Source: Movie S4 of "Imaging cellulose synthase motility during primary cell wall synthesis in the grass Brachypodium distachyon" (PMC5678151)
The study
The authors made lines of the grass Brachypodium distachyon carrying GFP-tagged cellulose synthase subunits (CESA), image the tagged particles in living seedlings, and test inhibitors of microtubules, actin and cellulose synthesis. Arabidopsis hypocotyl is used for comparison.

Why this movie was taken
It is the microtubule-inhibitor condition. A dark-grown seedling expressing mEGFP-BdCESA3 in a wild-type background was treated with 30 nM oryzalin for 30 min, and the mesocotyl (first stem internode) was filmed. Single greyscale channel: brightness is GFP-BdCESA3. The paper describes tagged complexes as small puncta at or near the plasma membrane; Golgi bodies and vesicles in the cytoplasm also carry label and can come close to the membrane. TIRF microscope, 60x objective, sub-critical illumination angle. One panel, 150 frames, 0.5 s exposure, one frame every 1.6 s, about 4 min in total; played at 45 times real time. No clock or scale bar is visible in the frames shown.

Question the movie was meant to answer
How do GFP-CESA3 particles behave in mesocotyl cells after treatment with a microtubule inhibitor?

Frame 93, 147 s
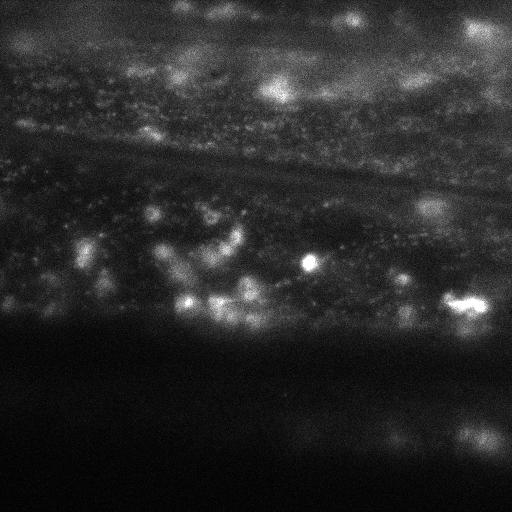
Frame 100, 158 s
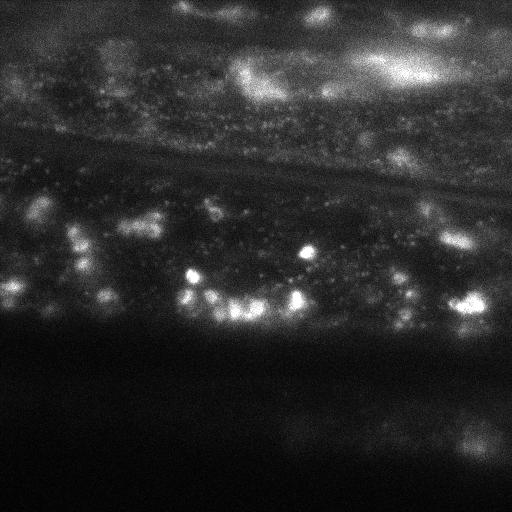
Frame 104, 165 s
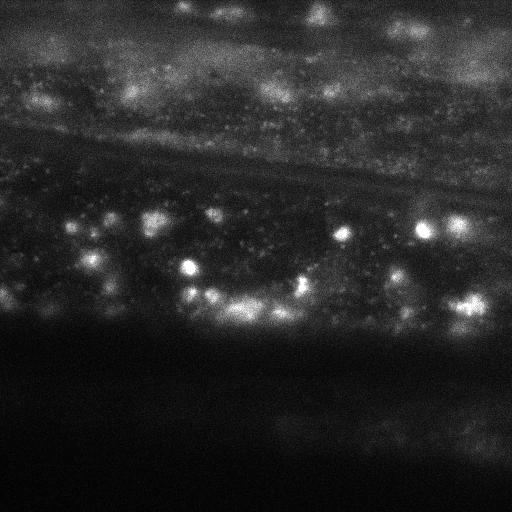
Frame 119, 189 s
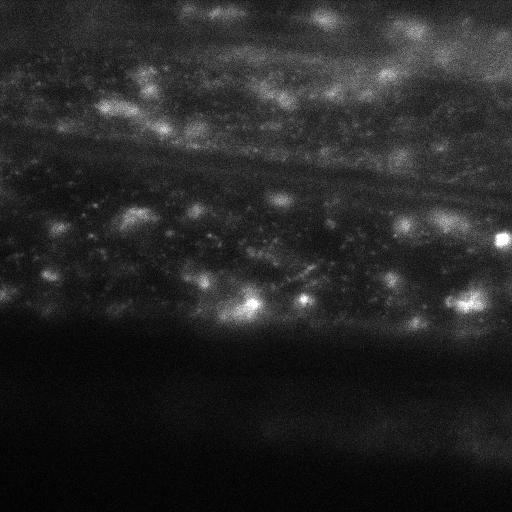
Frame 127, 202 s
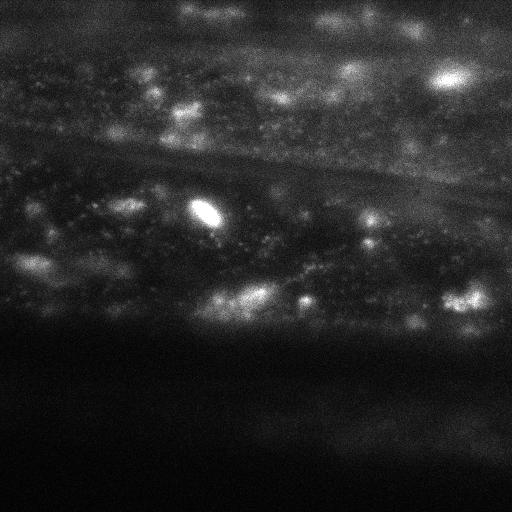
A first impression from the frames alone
One puncta row becomes clearer while membrane puncta elsewhere fade. Seen: the oblique row is faint early on but stands out at 142-149, 163-170 and 182-203 s, when fine puncta generally have lost contrast, and then thins. Bleaching alone should not make one row clearer. The increases follow repeated visits by compartments at its outer end. Inference: local delivery or recruitment along one track, as opposed to simple persistence of an old path. Haze from neighbouring bodies may brighten the line, so the contrast needs background correction.

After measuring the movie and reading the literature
Row fades overall; one end brightens, cause untested
In one grass stem cell, a row of cellulose-synthase dots was brightest at the start and faded along most of its length, but one end grew brighter for about a minute and a half around the time a bright Golgi-like body parked on it and left; whether the body delivered the material could not be tested.

First, what failed. The row was not faint early: in frames 1-10 it was already among the strongest of about 160 matched lines in the cell, and early averages show its inner half at its brightest. Contrast then fell about 40% by frames 131-140, slightly more than the median control line. Body visits in general leave no average gain in this movie or in S1, S5 and S6. And at the outer end the signal had already doubled before the main visit. So the broad claim, that one row becomes clearer through delivery, does not stand.

What remains is one event in one cell. The outer third rose from about 1000 units at frames 1-15, to 2100 at 81-85, 3650 at 98-102 and 4480 at 121-130, then fell to 3000, while the cell kept fading. With the same exclusion rule for row and controls, 1 of 485 segments matched its gain from frames 77-85 to 121-130, but 16 of 408 did by the end. Excluding a spot that drifts in from the inner row weakens this to 2 of 512 and 24 of 448. I chose the segment after looking, and control segments overlap, so these are descriptions rather than formal probabilities.

Seen: a compact body parks on the outer end at frames 88-98, shows a protrusion on the row side as it leaves, and a punctum is visible below it. Another body touches at 104-111 and adds haze. Two outer puncta later merge into a compact bright spot about ten times the median, on a falling background, which haze cannot explain. Three tracked spots creep at 116-172 nm/min, like complexes in the paper.

Untested: that the body supplied the material. Gains as large as this occurred in 9 of 1839 visited segments and 0 of 1251 unvisited, but without inflow 10 of 1586 and 2 of 1660. That leans towards visits mattering rarely, yet leftover body light could produce it. A planted-spot control shows that the pooled test would miss rare delivery. There is no Golgi or microtubule label, and microtubule loss was not verified.

I put body-derived material at 45% and coincidence with moving, merging puncta at 35%. The paper shows this movie in Figure 4 but measures only speed and says it did not quantify density or brightness. Golgi bodies leaving small CESA compartments, and delivery persisting under oryzalin, are known in Arabidopsis. At most this is one possible instance in a grass.

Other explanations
1. Convergence and inflow of moving complexes, blinking or small local depth change, coincident with the visit: about 35%. For: signal rising before the visit, inner spot moving into the segment, puncta at x 309 and 316 merging, unvisited spots gaining up to 28 units. Against: part of the gain survives excluding inflow; control spots did not brighten together. 
2. Haze or overlap from bodies: about 10% for the lasting rise, contributory at frames 104-119. Against: the end spot is compact and on a falling background. 
3. Plain persistence: right for the inner two thirds; about 10% as a full account including post-hoc choice of the segment. 
4. The bright end spot is a cortical CESA vesicle rather than inserted complexes: not exclusive with the main explanation and not separable here; it is about 10 times the median spot and nearly stops after frame 134.

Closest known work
PMC10656550 (opened), nearest: in Arabidopsis, Golgi membrane anchors at a cortical microtubule, the moving Golgi stretches a tail, and rupture leaves a small CESA compartment (59% of 71 events). Same appearance: compact body, protrusion, spot left behind. Differs: species, labelled microtubules and STL2 marker, no oryzalin during those events. PMC8745698 (opened): 20 uM oryzalin for 2 h did not significantly alter CESA vesicle tethering or successful delivery in Arabidopsis. Differs: single vesicles, much higher dose. It cites Crowell 2009 and Gutierrez 2009 on Golgi pausing and delivery at microtubules (not opened). PMC6161165: abstract only, CESA speed and microtubule proximity. PMC5678151: source, opened. LEFT AS NEW: only one possible instance in a grass, under low-dose oryzalin, on an existing row.

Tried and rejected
Puncta counting: too much hidden. Pooled before/after visit test in S4, S1, S5, S6: no excess gain; planted-spot control in S4 shows it detects an average of 20 units but not 10, so rare delivery stays possible. Spot-gain search: visited spots above the unvisited 99th percentile were 2 of 100, 3 of 141, 1 of 21, 5 of 187 in S4, S1, S5, S6; too few to claim. First matched-segment control was unfair to controls and replaced. My earlier argument that merging could not raise the segment signal was wrong, because an inner spot drifts in; retested without it. Gaussian fits at frames 110 and 119 failed beside bodies. Pixel size (about 65 nm) is estimated from the Figure 4 bar.

